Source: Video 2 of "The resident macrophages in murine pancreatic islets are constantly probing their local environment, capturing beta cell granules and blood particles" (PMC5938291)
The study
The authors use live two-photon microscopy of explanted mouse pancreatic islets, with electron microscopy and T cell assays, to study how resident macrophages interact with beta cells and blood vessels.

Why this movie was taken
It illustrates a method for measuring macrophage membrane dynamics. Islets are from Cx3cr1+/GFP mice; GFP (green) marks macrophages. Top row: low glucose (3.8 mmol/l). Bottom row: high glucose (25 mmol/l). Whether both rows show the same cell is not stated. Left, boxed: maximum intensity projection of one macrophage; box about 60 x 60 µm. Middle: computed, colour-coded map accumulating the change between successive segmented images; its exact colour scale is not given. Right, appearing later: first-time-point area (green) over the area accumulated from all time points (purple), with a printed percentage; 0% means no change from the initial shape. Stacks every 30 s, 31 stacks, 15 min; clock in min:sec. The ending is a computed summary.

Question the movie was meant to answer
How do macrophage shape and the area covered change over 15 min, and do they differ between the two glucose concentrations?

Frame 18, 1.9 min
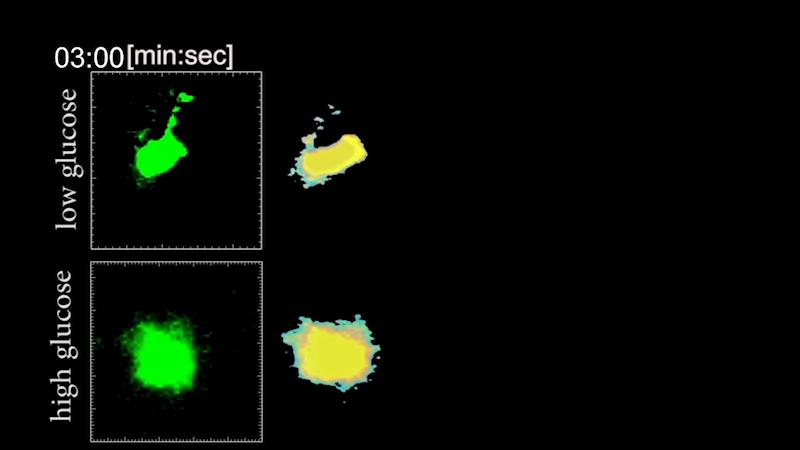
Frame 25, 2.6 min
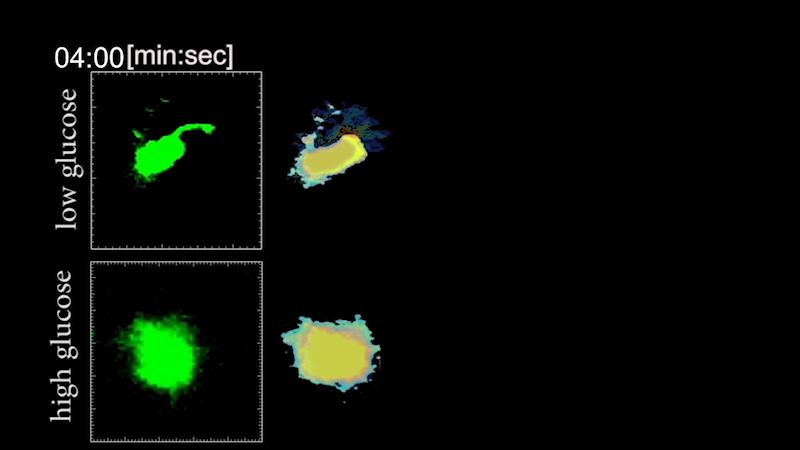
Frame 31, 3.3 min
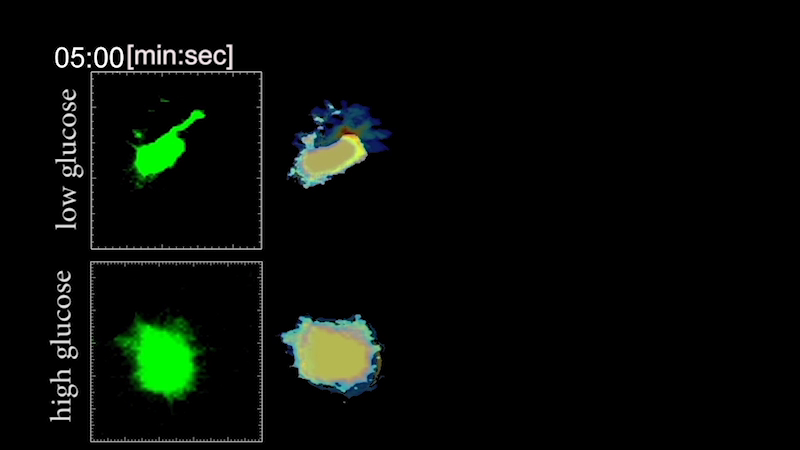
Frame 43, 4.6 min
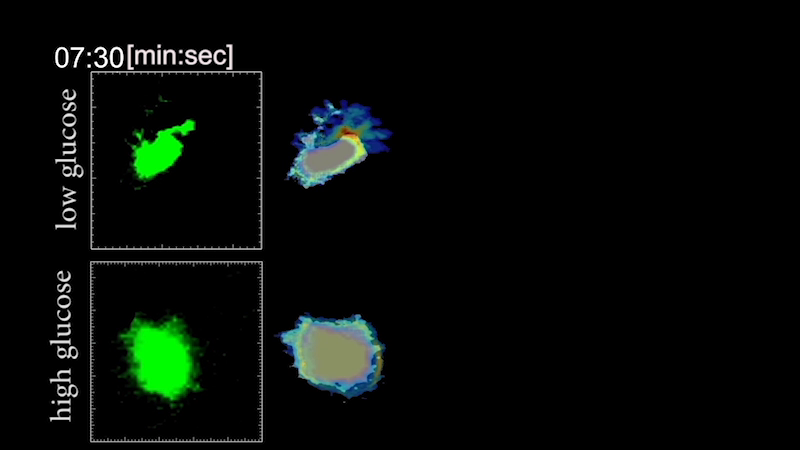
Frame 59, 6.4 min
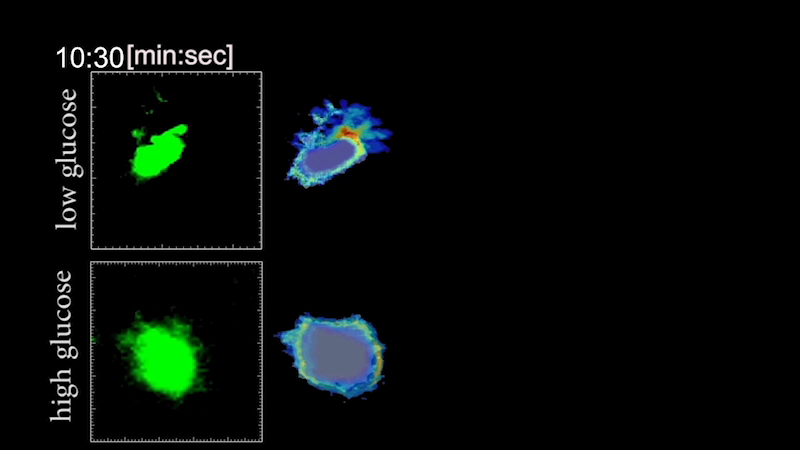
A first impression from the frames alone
One process sweeps the flank like an arm instead of sampling by extension and retraction alone. Frames: the process grows out by 3:00, bends over the body end by 4:00, swings partway back by 5:00, stands upright at 5:30, and later points outward at 8:00. It keeps a similar root, with tip displacements of about 7-19 µm (earlier notes), while the body stays in place. Knowledge: tissue macrophages and microglia survey with actin-driven processes, usually described as extending and retracting. Inference: pivoting one shaft would let a fixed cell sample a sector of tissue without rebuilding a process each time, perhaps through asymmetric actin turnover or myosin tension at the root. Only 23 distinct images cover 31 clock steps, so fast withdrawal and regrowth is not excluded.

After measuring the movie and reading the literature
An islet macrophage's single arm keeps changing direction
In one islet macrophage in low glucose, a single arm pointed in a new direction in several successive scans while the cell body stayed put, but scans 30-60 s apart cannot show whether one arm swings or is rebuilt.

Whether one arm really swings cannot be decided here: the shaft is not followed between scans, depth is lost in projection, and the one test of a fixed hinge came out against it. What is seen, in one cell, is a stationary low-glucose macrophage whose single blunt process keeps changing direction.

The process grows to about 16 µm and takes angles of 66°, 10°, 34°, 58°, 125°, 35° and 2° in successive distinct images, then shortens to a stub. The body centre drifts about 2 µm, a separate fragment stays put within about 2 µm, and the body turns about 10°. Drift and whole-cell rotation are excluded.

I classed the 12 steps from f9 to f54 at four thresholds. Four consecutive steps, f22 to f37, are swing-like at every threshold: a clear turn, similar length, a base moving 3.4 µm or less. Two, f37-39 and f44-47, are replacement-like at every threshold. Six are small or change class. At 8:00 the base has jumped about 6 µm to another corner and the old site is a smooth shoulder, so the first reader's 'outward' position is not the same process. That exchange took about 30 s, so rebuilding between scans is possible in this cell.

The best case for a swing is f22-24: about 30 s, 40-56° of turn, near-constant length, a smooth bend. Full withdrawal and regrowth would need about five times the one outgrowth speed I could measure. All 31 stacks together show no large excursion beyond the displayed images. Against this, the base shifts 3 µm even in that step, and the hottest patch of the paper's change map lies on the root and empties and refills. I favour a mixture of bending, base sliding, partial retraction and at least one replacement. The cause, actin or myosin, is untested.

The paper reports extension from different points with rapid retraction from anchored cells, and plots the fan of positions in Fig. 2b-c; re-aiming is not described in the text. Figs 1-3 and ESM Figs 1-2 add no time course at this speed. None of the two other movies opened can test it: one is a duplicate, the other is sampled every 8 min.

Sweeping protrusions are known: Leijnse and colleagues show filopodia rotating, bending and sweeping in many cell types and cite sweeping macrophage filopodia. What is left is the setting, an intact islet, and a thicker process in a single cell. Scans every 2-5 s with depth kept would settle it; the original 31 stacks would help but could not exclude replacement between scans.

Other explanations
1) Serial replacement (withdraw and regrow, or a new branch as the old collapses); about 40%. For: f44-47 loses about 10 µm and gains about 7 µm at another root in about 30 s in this very cell, so the speed argument is weak; f37-39 goes from 125°/14.5 µm to 35°/6.3 µm; the root patch empties and refills. Against: f22-24 at near-constant length; a process is present in every displayed image from f9 to f54. Not excluded.
2) Projection: motion mainly in depth, or several processes at different depths taking turns; contributes to an unknown degree, about 15% as main cause (overlaps with 1). No depth data are supplied.
3) Drift, whole-cell rotation or repeated frames: below 3%. Body and fragment stay in place and the body turns about 10° against about 115°; repeated frames only lower the sampling.
4) Passive displacement by moving tissue: about 5%. The fragment about 9 µm from the body centre does not follow the process.
5) Actin or myosin asymmetry at the root (first reader): untested.

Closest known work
PMC8960877 (Leijnse 2022, opened), nearest: filopodia of many cell types, on glass and in collagen, rotate, bend, buckle and sweep about their base; it cites a 'periodic sweeping motion of macrophage filopodia' at 1.2 rad/s (Zidovska & Sackmann 2011, not opened). Same: a protrusion sweeping about its base, known even in macrophages. Left as new: a resident macrophage in an intact islet, a thicker process re-aimed over 30-60 s steps, in one cell and without proof of continuity.
PMC5938291 (source, opened): same cell; extension and retraction, anchored body, the plotted fan; no lateral re-aiming described.
PMC2583051 (opened): sessile Langerhans cells with repetitive dendrite extension and retraction (dSEARCH); the passages read mention no angular re-aiming.
PMC5783715 (abstract only): microglia constantly extend and retract processes.
PMC12402336 (abstract only): macrophage dendrite-like pseudopods widen the search radius after bacterial challenge.

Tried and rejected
First panel alignment clipped the purple panel and a wrong µm scale was used; redone in checks. Heat-map colours to exact change counts: correlation with my 23-image counts is only 0.63 and the scale is unknown, so only hot-spot position and outer extent are used. Alignment needed an anisotropic stretch (1.16 x 0.87), so small offsets of a few pixels are unsafe. The claim that the process stays at 10 µm or more from f17 to f37 fails at high thresholds (8.8-9.1 µm at f17, where the shaft breaks up) and was dropped. Video 3 as a replicate: rejected for its 8 min step.

